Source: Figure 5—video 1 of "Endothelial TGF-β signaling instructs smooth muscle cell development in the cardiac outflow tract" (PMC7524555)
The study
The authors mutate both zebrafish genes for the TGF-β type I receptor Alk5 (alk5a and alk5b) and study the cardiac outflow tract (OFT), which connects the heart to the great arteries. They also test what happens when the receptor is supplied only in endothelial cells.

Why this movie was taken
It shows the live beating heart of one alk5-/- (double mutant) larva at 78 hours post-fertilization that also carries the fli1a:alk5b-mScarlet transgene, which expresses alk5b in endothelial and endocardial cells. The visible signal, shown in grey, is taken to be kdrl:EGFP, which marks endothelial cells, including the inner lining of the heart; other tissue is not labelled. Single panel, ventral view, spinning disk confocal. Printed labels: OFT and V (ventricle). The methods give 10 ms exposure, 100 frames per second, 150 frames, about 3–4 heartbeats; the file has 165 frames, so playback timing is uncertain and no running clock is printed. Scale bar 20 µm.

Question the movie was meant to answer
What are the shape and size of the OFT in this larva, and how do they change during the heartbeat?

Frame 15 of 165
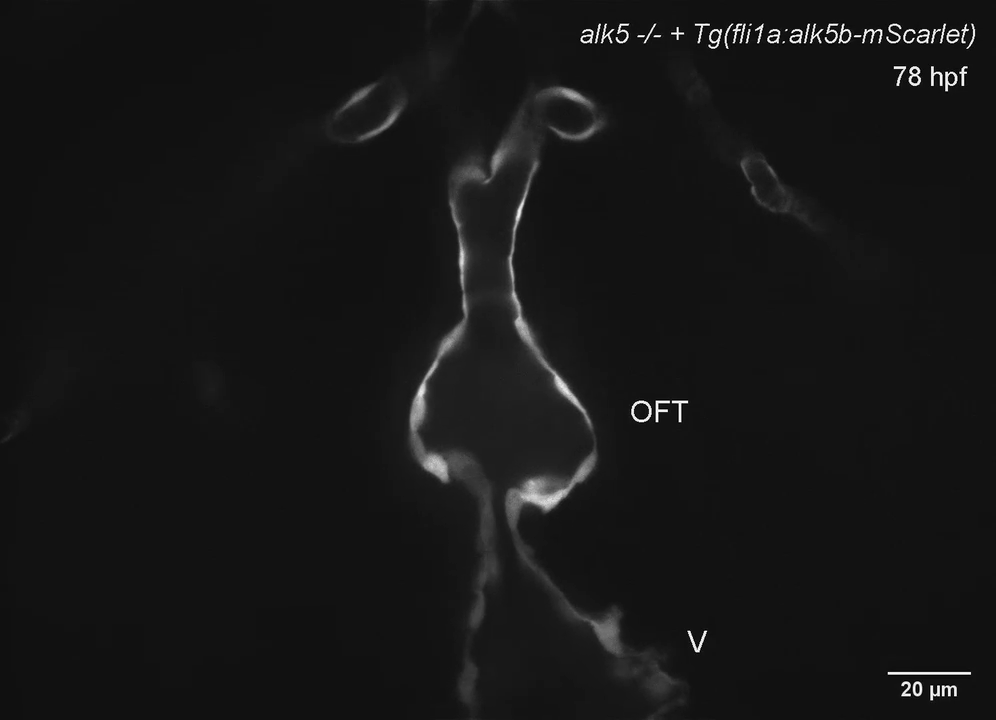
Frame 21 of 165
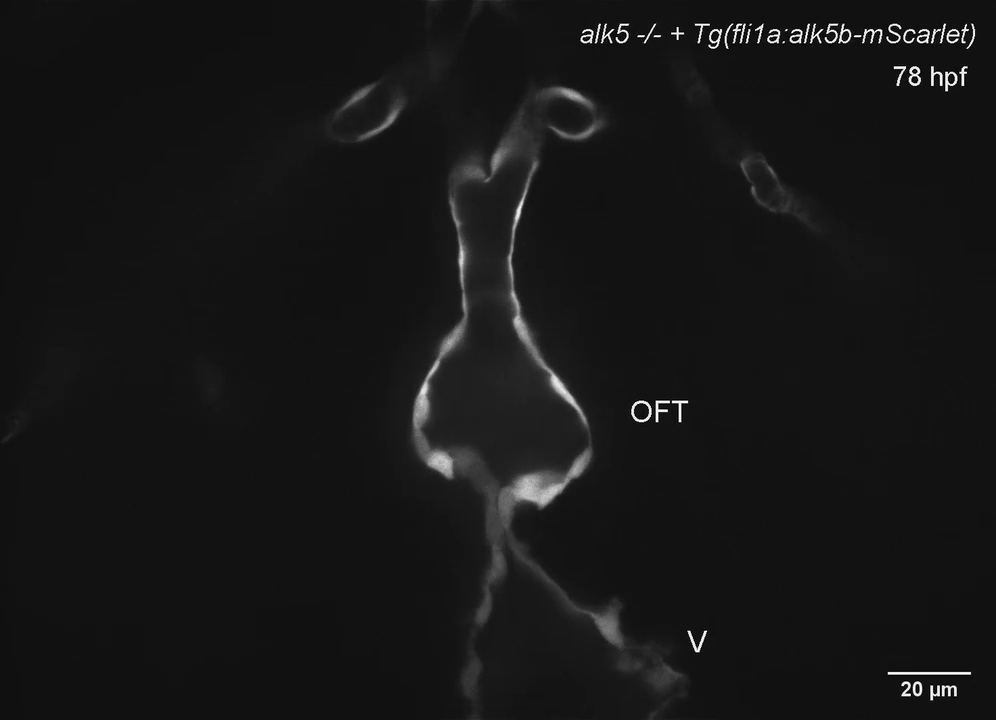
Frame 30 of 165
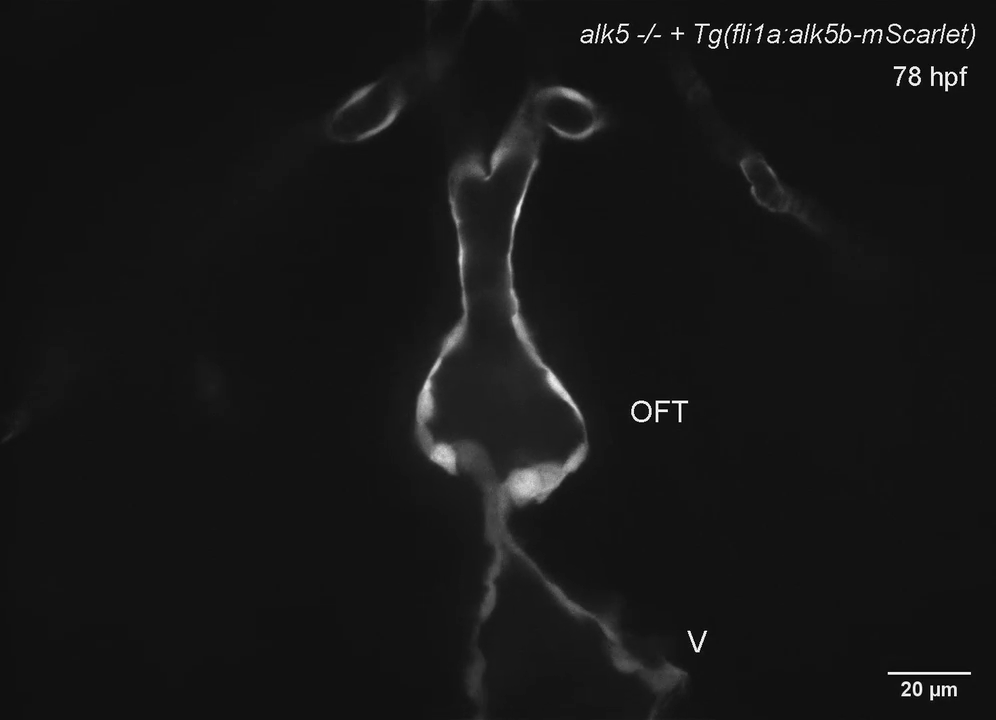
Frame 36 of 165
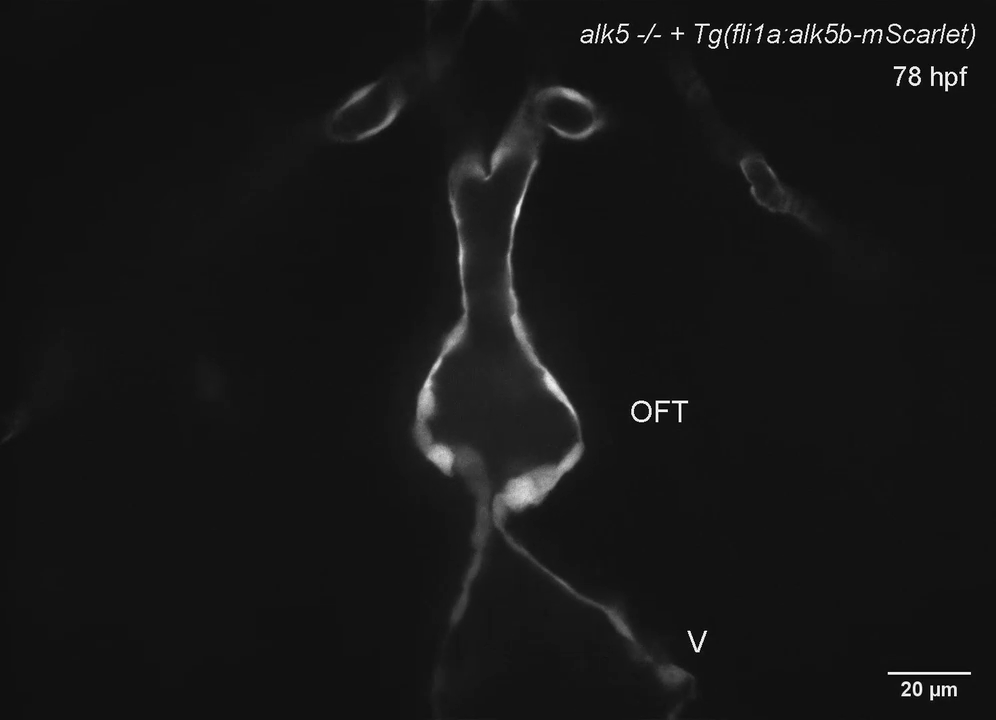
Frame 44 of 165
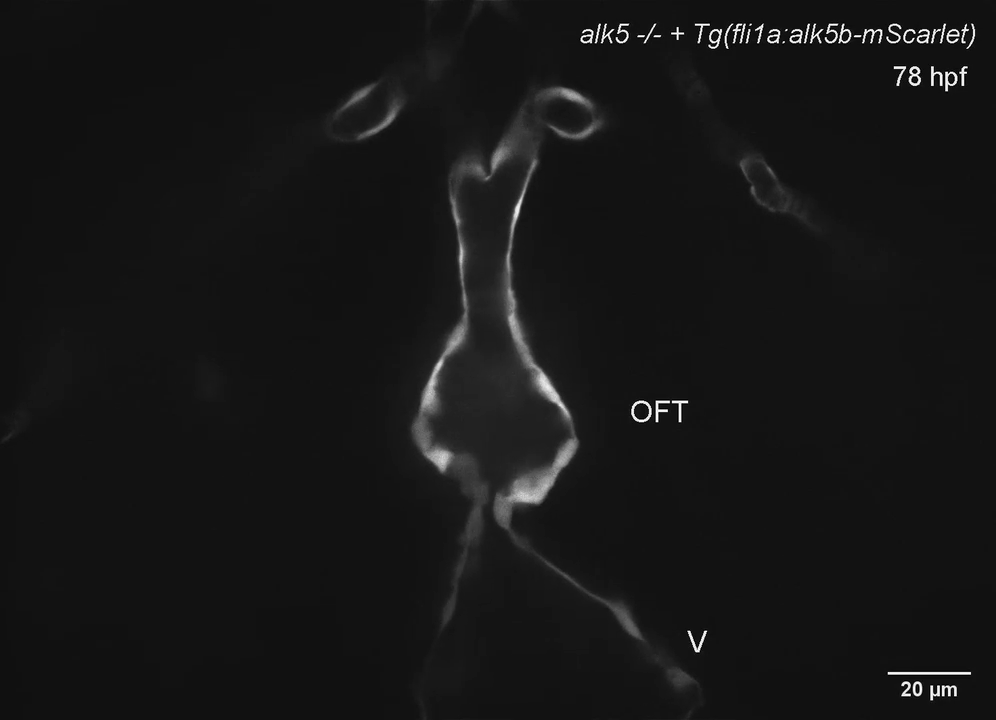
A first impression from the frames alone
Neck calibre ignores most of the chamber's recoil, then falls when the outlet unseals. In frames 21-33, 85-96 and 150-159 the chamber narrows from about 44-43 to 41 µm, yet the neck stays near 12 µm. The neck drops to about 11 µm only around frames 36-44, 96-103 and 159-165, when the ventricle relaxes and the seam between the folds appears. If the neck acts as a passive pressure gauge (inference), pressure is held while the chamber shrinks and falls only at unsealing. That would fit active or late-tensioned chamber wall shortening followed by pressure loss through a leaky outlet, better than simple elastic recoil with steadily falling pressure. Axial towing by the relaxing ventricle could also narrow the neck. The change is under 1 µm and close to the resolution of this display.

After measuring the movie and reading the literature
Vessel's apparent steady width is largely wall sliding
In one rescued zebrafish larva, the vessel beyond the heart's outflow chamber seems to keep its width while the chamber shrinks, but much of this disappears when the same piece of wall is followed, leaving a small lag and a second narrowing after the outlet visibly parts.

The larval outflow tract fills during ejection and empties into the ventral aorta while the ventricle relaxes. The first reader proposed that the neck beyond it keeps its width while the chamber shrinks, so pressure is held, and narrows only when the outlet unseals. Flow, pressure and muscle activity cannot be tested in these movies, so only the shape change can be judged.

The shape change is there, in 2 of 2 complete beats of one larva. After removing duplicate frames, the neck at image row 300 goes from 12.15 to 11.83 µm while sealed and to 10.87 µm afterwards; the chamber goes from 42.4 to 37.8 to 34.8 µm. Noise is 0.014 µm, so this is real.

It does not hold for the whole neck. By unsealing, row 300 has done a quarter of its narrowing, rows beside it 41–48% and the vessel farther downstream 58–76%. The wall slides 0.4–1.9 µm along its axis and the neck flares, so a fixed line meets different tissue over time. Following the wall, the same site has done 42–44%. Some lag survives: the wall-followed OFT is at 52–54%, wall-followed row 260 only at 37%, and the minimum width at about 25%. These speak for a small real lag. In the wild-type larva neck and chamber fall nearly together, but its outlet does not unseal before the minimum, so it is a weak control. The mutant has no such neck.

All levels do narrow again after the ventricle widens and the seam parts, but row 300 starts falling a few frames earlier. In this larva the outlet parts 100–110 ms before the OFT minimum (2 of 2 beats); in one wild-type larva 10–20 ms (4 of 4). A leak is possible. Against it, the mutant, in which the paper reports backflow, parts only at about its minimum in the one beat viewed, and this heart is slower (0.56 s against 0.38 s). Filling pressure on the leaflets, or a section through a moving slit, would look the same.

The paper reports backflow in mutants and wild-type-like OFT expansion in rescued larvae, with no neck trace or outlet timing in the parts examined. The nearest known result is the elastic, non-contractile trout bulbus that keeps outflow pressure relatively constant (PMC8596013). What is left as new is a small lag at one site and an outlet-timing lead, both from one rescued larva, with cause untested.

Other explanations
(1) First reader's version: pressure held while an active wall shortens, then lost by leak. About 8%. For: fixed row 300, minimum width. Against: the vessel downstream (wall-followed row 240) has done 54% of its narrowing by frame 94; neck fall starts before parting; no evidence of contraction; the adult trout bulbus is described as non-contractile and elastic (PMC8596013).
(2) Passive elastic recoil at nearly constant pressure, then a drop. About 17%. For: the residual lag, and known adult fish mechanics. Against: the same downstream narrowing; not shown in larvae.
(3) Stretch or plane shift with the ventricle explains most of the narrowing itself. About 15%. For: ventricular widening and the second fall coincide within 20–40 ms; slide is measured. Against: walls stay sharp and narrow at every level.
Separate question, why the outlet parts early here: leaflets opened from the ventricle by filling in a slow heart (about 35%; beat 0.56 s against about 0.38 s in wild type and 0.41 s in the mutant, from minima); a section through a moving slit sealed elsewhere (about 40%); residual leak (about 25%). Against leak: the mutant, which the paper says does have backflow, is seen to part only at about its OFT minimum, so early parting in this plane is not a tested sign of leak.

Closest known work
Nearest: PMC8596013 (opened in passages): trout bulbus as an elastic non-contractile windkessel keeping outflow pressure relatively constant. Same principle; adult, ex vivo. Left as new: only a small site-specific lag in one larva.
PMC7524555 (opened in passages): same movie; backflow in mutants and restored expansion, but no neck calibre or outlet timing in rescued larvae.
PMC11346936 (opened in passages): medaka micro-PIV, backflow from bulbus to ventricle late in ejection at 13 dpf; known outlet reflux, other species, no neck trace.
PMC11835490 (opened in passages): axial aortic stretch coupled to ventricular motion in humans; the coupling that confounds fixed-line widths.
PMC11998914 and PMC13662053 (opened in passages; nothing on this question returned).

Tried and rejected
Noise as the cause of the hold: rejected (0.014 µm). Duplicate frames: removed. Row 440 not relied on, because its trace jumps with changing wall features. The claim that wall-following makes neck and OFT identical (44% against fixed-row 360 at 46%) was withdrawn: like for like it is 44% against 52–54%. The automatic seal detector failed in the alk5-/- movie (calls the outlet sealed during visible opening), so one beat was viewed instead: shut at frames 50–54, slightly parted from 56–58, minimum at 55. First wild-type rotation had the wrong sign, redone. Bleaching and saturation not tested separately. Not possible here: flow, pressure, other planes, other rescued larvae.

